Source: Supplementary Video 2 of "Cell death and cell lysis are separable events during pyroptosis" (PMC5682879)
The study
The authors use time-lapse fluorescence microscopy to follow single mouse bone marrow-derived macrophages after inflammasome activation, tracking membrane permeability, cytosolic contents and cell shape. The stimulus is RodTox (anthrax protective antigen plus LFn-PrgJ), which activates the NAIP2/NLRC4 inflammasome.

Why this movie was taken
It is the RodTox + 5 mM glycine condition, to be compared with RodTox alone (Video 1). Glycine is used as an anti-lytic reagent. The field holds a 1:1:1 mixture of wild-type tdTomato-expressing cells, wild-type GFP-expressing cells and non-fluorescent caspase-1/11-deficient cells (internal control). Four panels: merged with DIC (top left), tdTomato (red, top right), Sytox Blue (blue, bottom left), GFP (green, bottom right). tdTomato and GFP report cytosolic protein; Sytox Blue is a nucleic acid dye excluded from cells with intact plasma membranes. 60 frames; frame interval, clock and scale are not given.

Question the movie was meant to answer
With glycine present, do the cells take up Sytox Blue, and do their tdTomato and GFP signals and shape change, and when?

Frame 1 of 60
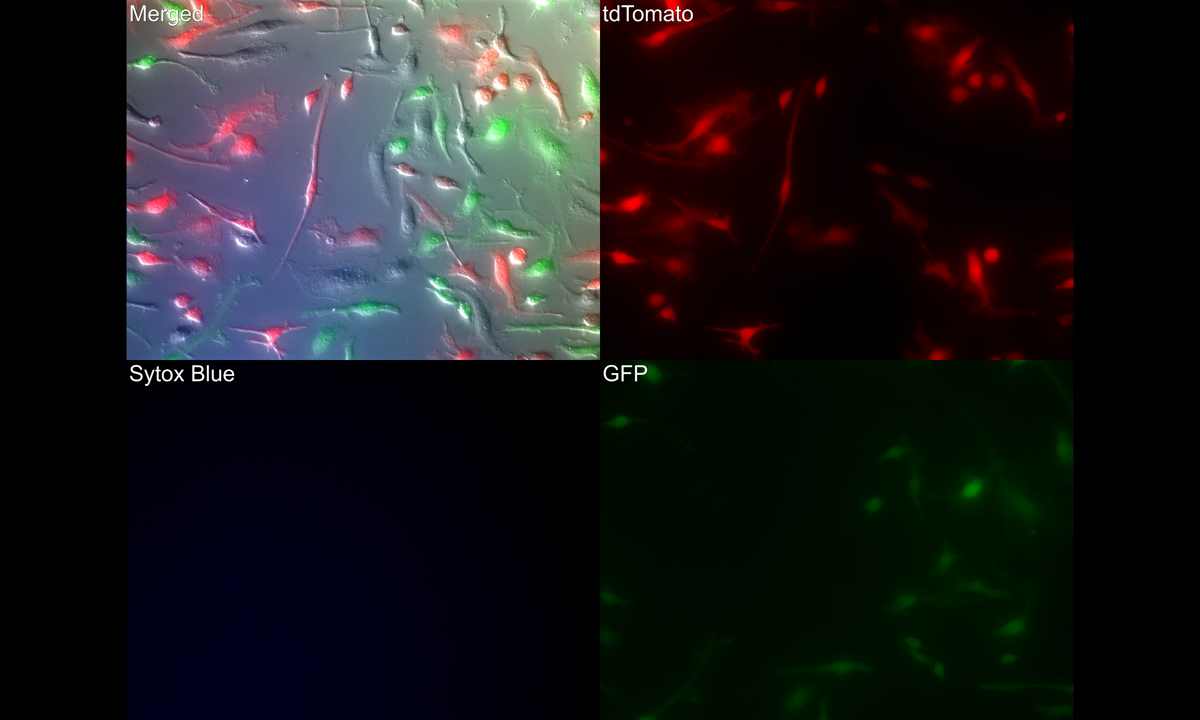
These bone marrow-derived macrophages still hold intact plasma membranes, so pyroptosis has not visibly begun. No nucleus is stained by Sytox Blue, and wild-type cells retain tdTomato or GFP throughout their bodies and processes. Most cells are spread or spindle-shaped with long, thin extensions, as adherent macrophages supported by a working cytoskeleton normally are. A few tdTomato cells are already round, but they keep their protein and exclude the dye, so they are probably loosely attached rather than dying.

From other work, protective antigen delivers LFn-PrgJ into the cytosol, where NAIP2 binds this bacterial secretion-rod protein and NLRC4 assembles around it. Caspase-1 is then activated and cleaves gasdermin D, whose N-terminal fragments form membrane pores. Ions and water crossing those pores can swell the cell until it ruptures. Glycine is thought to block that final rupture rather than the upstream signalling.

The experiment can therefore separate the two steps: Sytox Blue entry would report permeability to a small dye, while loss of tdTomato or GFP would report escape of large cytosolic proteins. The non-fluorescent caspase-1/11-deficient neighbours receive the same toxin and glycine, so they should reveal any damage that does not depend on these caspases.

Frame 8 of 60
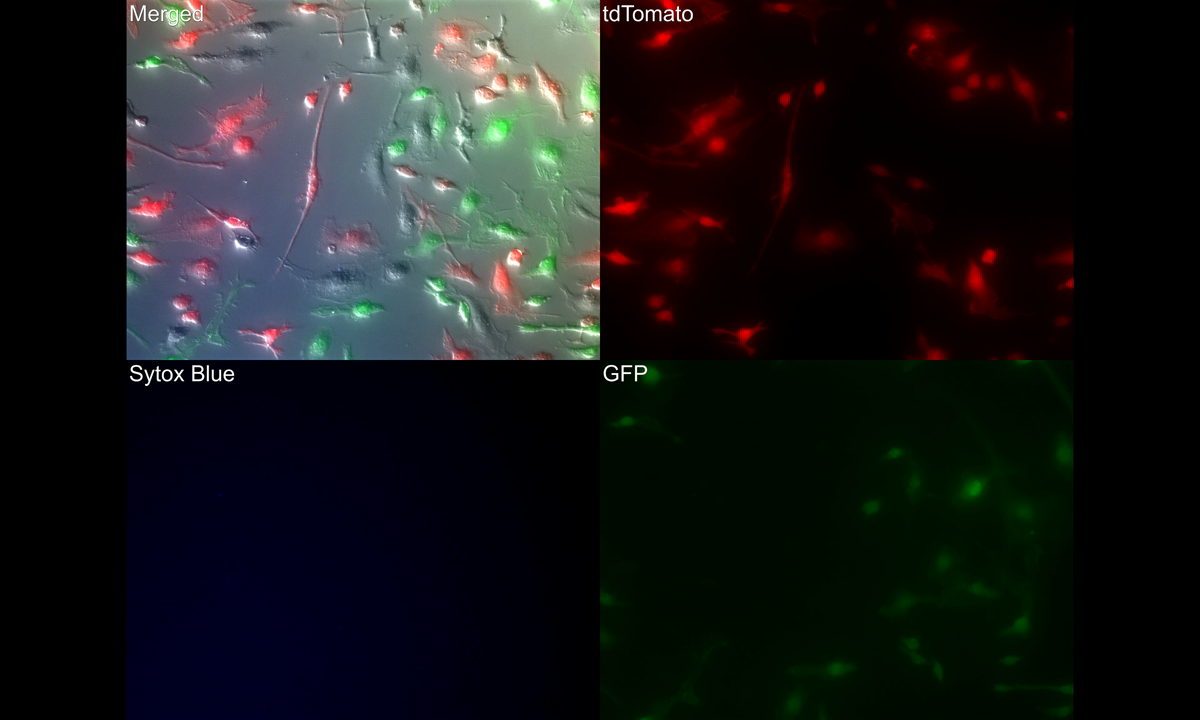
The macrophages are still excluding Sytox Blue, so no cell has become detectably permeable to the dye. The one faint Sytox point near a tdTomato cell is far too small to be a stained nucleus. Wild-type cells also keep tdTomato and GFP in their bodies, with no abrupt loss that would signal rupture.

Shape is changing first, gradually and modestly. Several spread cells draw in their thin margins and become more compact and granular; a GFP cell low in the field shortens as its body rounds, while the long tdTomato spindle cell keeps its processes. Some non-fluorescent cells also contract and look rougher. Because those are probably the caspase-1/11-deficient controls, this early remodelling cannot be assigned to pyroptosis: ordinary motility or a response to toxin or medium could explain it, and a slight focus shift may exaggerate the texture.

NLRC4 assembly could already be under way, but nothing here reports it. It is too early to credit glycine with preserving these cells.

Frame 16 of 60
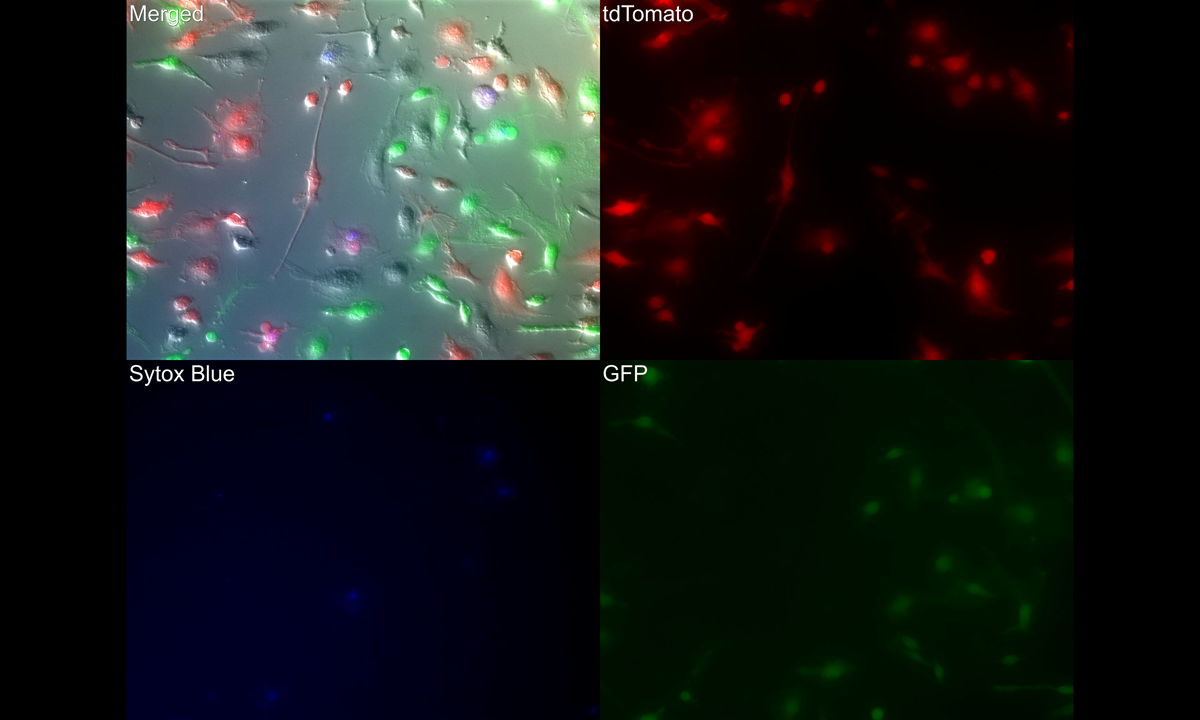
The first macrophages have become permeable to Sytox Blue despite glycine, a few at a time. A spread tdTomato cell near the centre goes first: its nucleus stains gradually from frame 11, and a rounded, tdTomato-filled bulge follows. A tdTomato cell in the upper cluster, a nearby GFP cell and a branched tdTomato cell low in the field all stain at frame 13, while most neighbours still exclude the dye.

The GFP cell and the branched tdTomato cell push out smooth, reporter-filled balloons, so their membrane has not burst while it admits a small dye. This fits gasdermin D pores with osmotic swelling lifting membrane off the cortex, and rupture probably held back by glycine. Retention is not equal: the branched cell keeps nearly all its tdTomato, whereas the GFP cell is already about a third dimmer, probably through slow leakage. The upper tdTomato cell swells as a whole and looks pale, mostly because its protein is diluted in a larger body. In a spread GFP cell low on the left, a branched process collapses between frames 15 and 16 and its cytosol gathers into a ball that is faintly Sytox-positive as soon as it forms. Staggered onset probably reflects different times of inflammasome assembly.

A Sytox-positive body without reporter appears in the upper field at frame 15, where there was no cell a frame earlier, and settles there. It is a detached, already permeable cell drifting in, so it says nothing about the resident caspase-1/11-deficient controls.

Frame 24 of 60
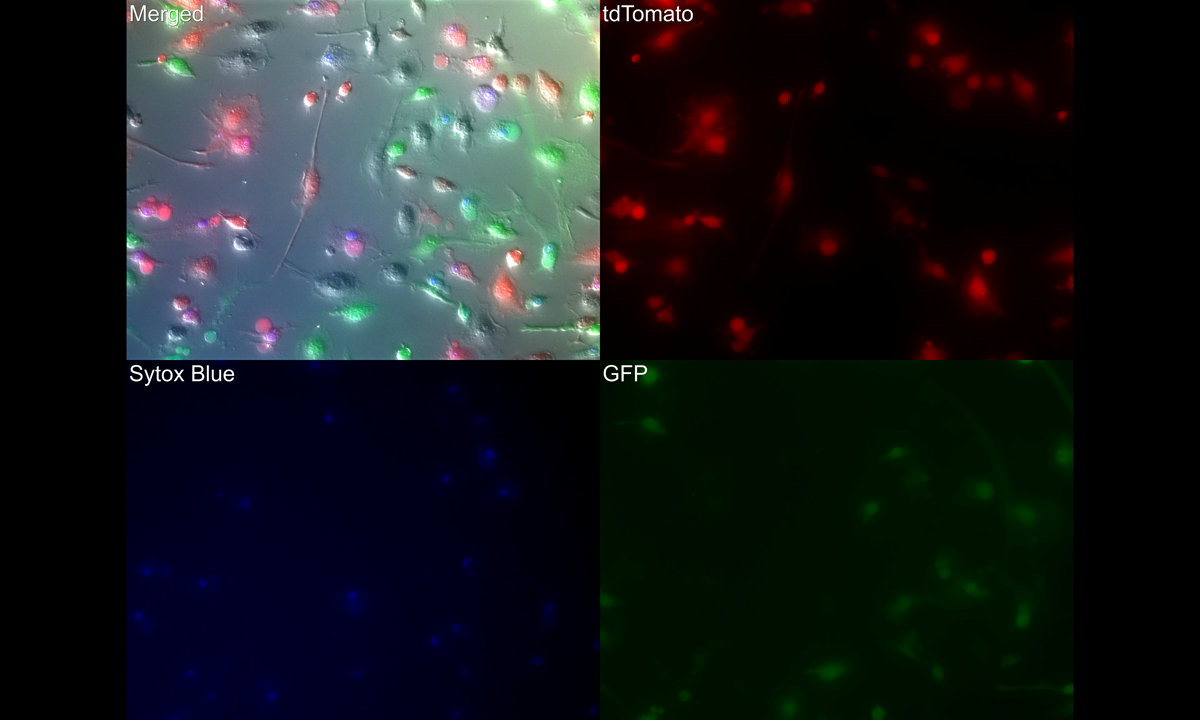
Permeabilization is now spreading quickly through the wild-type macrophages, with Sytox-stained nuclei rising from about seven to about two dozen, the steepest rise so far. The tdTomato cells at the left edge stain early in this interval, followed by several GFP cells and one tdTomato cell of the large spread pair. The long tdTomato spindle cell still excludes the dye and keeps its processes.

Ballooning and protein retention continue after dye entry. The branched tdTomato cell's bulge grows into a smooth sphere, the central cell's bulge enlarges, and the left-edge cells push out similar reporter-filled spheres. Solute and water entry through gasdermin D pores probably drives this swelling, while the distended membrane holds the protein.

Retention is weaker in some GFP cells. The first GFP cell to stain is down to about half its GFP although its balloon stays intact and keeps growing, and a second GFP cell nearby becomes Sytox-positive and loses about a third. GFP cells that still exclude the dye do not fade, so bleaching is an unlikely cause and slow leakage through an unbroken membrane is more probable. Recognizable resident non-fluorescent cells remain unstained, strengthening the case that permeability depends on caspase-1/11.

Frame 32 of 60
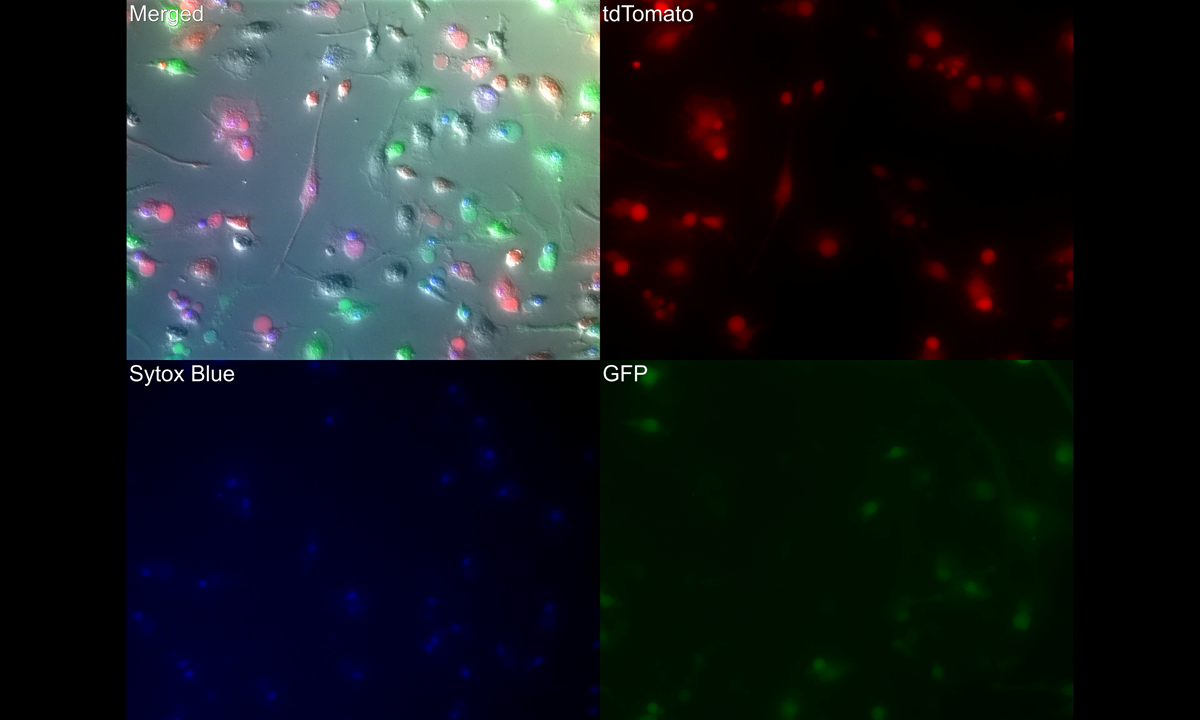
Permeabilization continues at a slower pace, with about seven more wild-type macrophages staining, and swelling follows cell by cell; many wild-type cells still exclude the dye. Two spread or branched GFP cells on the right stain with Sytox Blue early in the interval; the second tdTomato cell of the spread pair and the long spindle cell follow near the end. That spindle cell still has its long processes and tdTomato, so dye entry precedes any collapse of its shape.

The large tdTomato cell at lower right stains at about frame 27 and bulges into a bright sphere within two or three frames, while the lower-left tdTomato cells form several small balloons instead of one. Balloon number probably depends on where membrane detaches from the cortex.

Most tdTomato balloons stay bright, arguing against widespread rupture. GFP retention varies from cell to cell: the spread GFP cell at the right keeps its signal after staining, the branched GFP cell beside the centre loses about a third, and a long GFP process low at the right edge dims gradually after its cell body stains. Slow leakage or redistribution into swollen bodies could explain this; GFP cells that exclude the dye stay bright. Resident non-fluorescent cells remain unstained.

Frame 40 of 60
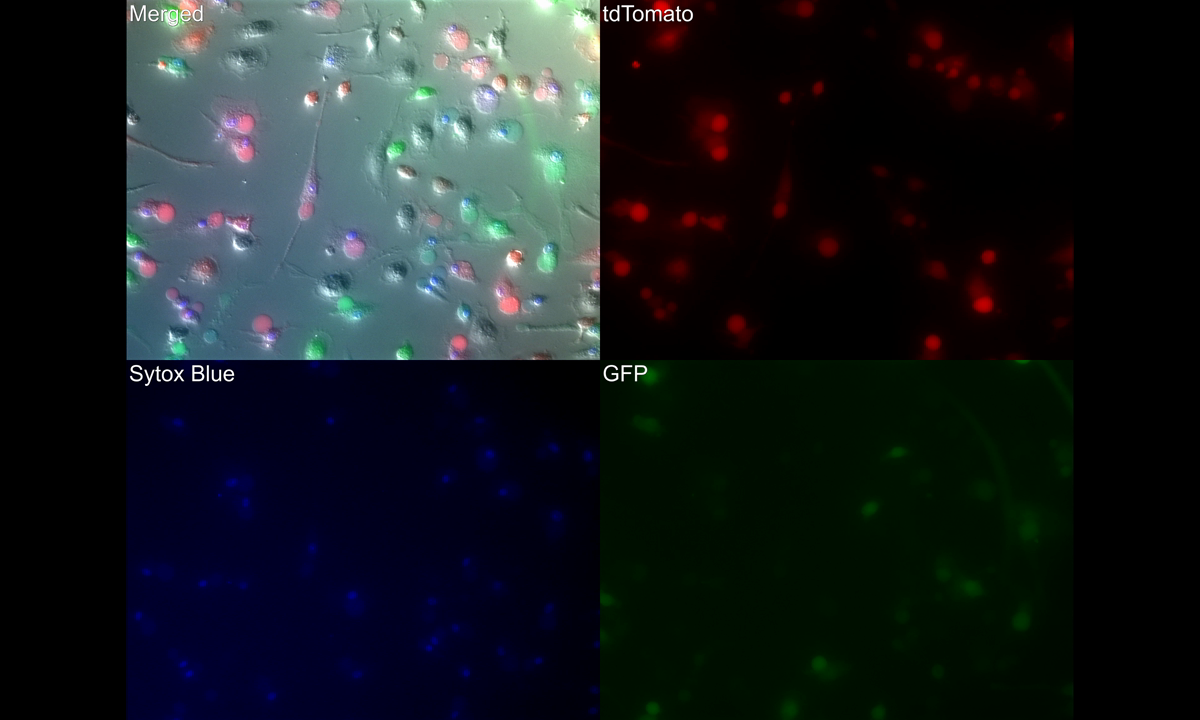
The late-permeabilized macrophages are now swelling, while several more wild-type cells take up Sytox Blue. The spindle cell, stained by the last note, gathers tdTomato into a growing bulge at one end of its body yet keeps its long processes. Dye entry therefore precedes ballooning here, probably because swelling first lifts membrane where cortical attachment is weakest. In the spread tdTomato pair, diffuse protein in the upper cell moves into an enlarging sphere.

The granular tdTomato cell at upper right stains and then forms balloons. The elongated GFP cell at upper left stays compact and bright until the end, when it stains, dims and spreads softly.

Protein retention still varies: most tdTomato spheres remain bright, but a GFP cell at the right edge stains at the start of the interval, puts out small GFP balloons and loses more than half its signal. That suggests substantial leakage although the balloons remain round, so glycine's protection looks incomplete. GFP cells that exclude the dye keep their brightness, so bleaching does not explain the loss. Most non-fluorescent cells still exclude the dye, as do several round tdTomato cells.

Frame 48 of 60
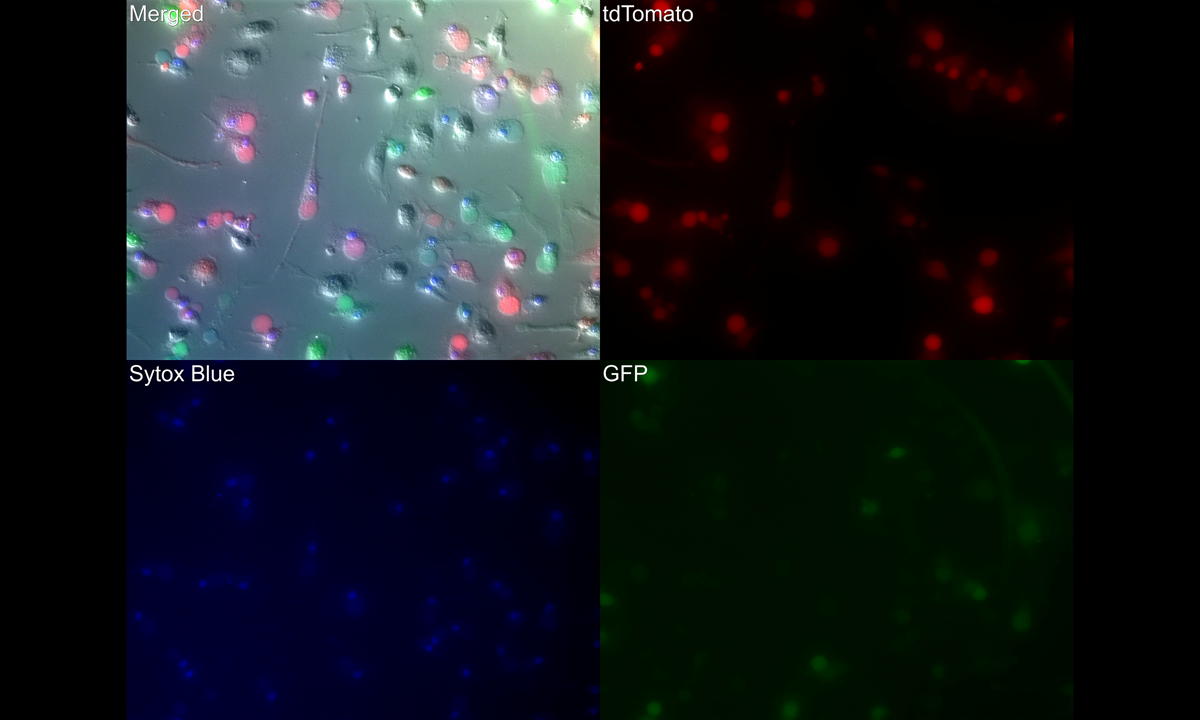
Late-responding macrophages are crossing the same permeability threshold, while cells that ballooned earlier have largely settled. The small round tdTomato pair beside the spindle cell's upper process stains with Sytox Blue in the first half of the interval, as does a round tdTomato cell at lower right. Rounded cells had therefore kept intact membranes but could still respond, and probably activated caspase-1 late. The compact GFP cell right of centre stains only toward the end and dims as it does so.

Swelling continues in recently stained cells: the upper-left tdTomato cell gathers its protein into balloons, and a left-hand tdTomato cell forms a chain of small ones. Older spheres mostly stay bright without bursting, and the spindle cell keeps its bulge and processes, consistent with glycine holding back lysis. Protection still looks uneven, since one left-edge tdTomato balloon fades over several frames while staying round, probably by leakage. Most non-fluorescent cells, a few tdTomato cells and several GFP cells, including the elongated bright one and others at the lower and left margins of the field, still exclude the dye.

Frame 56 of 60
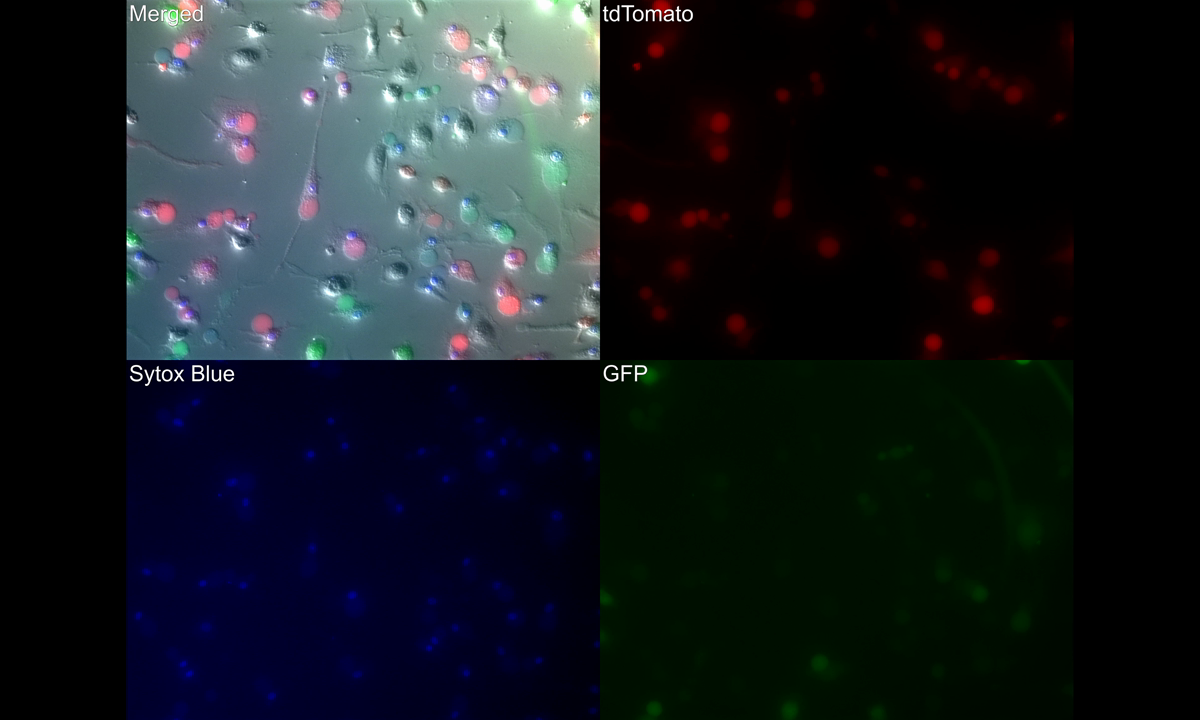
Permeabilization is reaching a few more late wild-type macrophages, while some older balloons lose their protein. The elongated GFP cell that had resisted stains with Sytox Blue midway through the interval and, one frame later, begins to put out a row of small balloons as its body dims, so swelling follows entry almost at once here. The granular tdTomato cell in the lower left stains later, but has not yet ballooned. The GFP cell stained at the last note fades further as its signal spreads into a soft halo, probably dilution in the swollen body plus leakage.

Glycine's protection is incomplete. The left-edge tdTomato balloon loses most of its remaining signal, and one in the upper-right cluster, already dimming, empties yet leaves a thin round outline. That ghost suggests protein escaped gradually through a permeable membrane without the balloon collapsing; bleaching is unlikely, since neighbouring balloons stay bright.

Most tdTomato spheres and the spindle cell are unchanged. Some wild-type cells remain intact: two small tdTomato cells right of centre and a few GFP cells at the lower and left margins exclude the dye and keep their reporter, so not every cell has responded. Most non-fluorescent cells also exclude it, supporting caspase-1/11-dependent permeabilization.

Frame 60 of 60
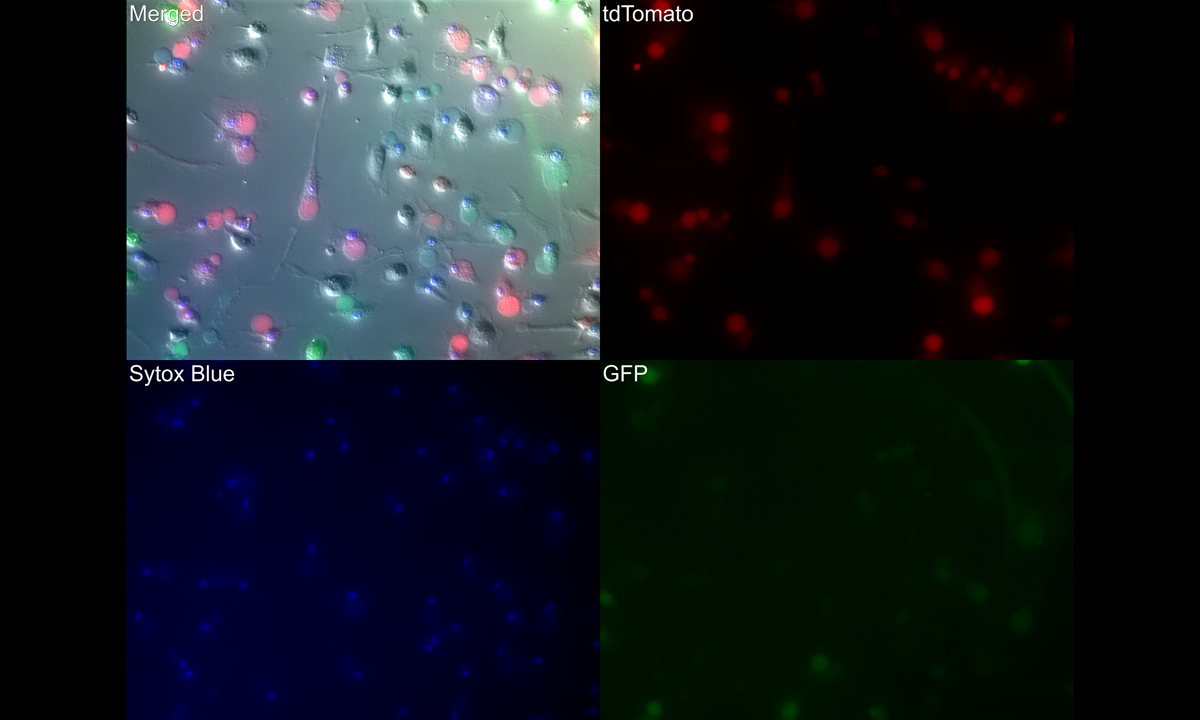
The late responding macrophages are still progressing from permeability to swelling, while most of the population is unchanged. The granular lower-left tdTomato cell, Sytox-positive at the last note, now pushes out a small tdTomato-filled balloon as its nuclear stain strengthens. This again places dye entry before ballooning. Cells are still crossing the threshold: the nucleus of a small cell in the upper-right tdTomato cluster brightens, a GFP cell at the lower margin stains, and so does a small cell at the top. That top cell carries weak tdTomato from the start, so it is a dim wild-type cell, not a caspase-1/11-deficient control.

Older tdTomato spheres and the spindle cell's bulge and processes persist, whereas the cell with the chain of small GFP balloons loses about a third of its remaining signal.

Overall, glycine did not prevent Sytox Blue entry or swelling, but many cells, especially tdTomato cells, kept much of their cytosolic protein. This fits gasdermin D pores opening while glycine delays final rupture, incompletely; how large its effect is needs comparison with RodTox alone. Most non-fluorescent cells, two small tdTomato cells right of centre and a few GFP cells at the margins still exclude the dye.

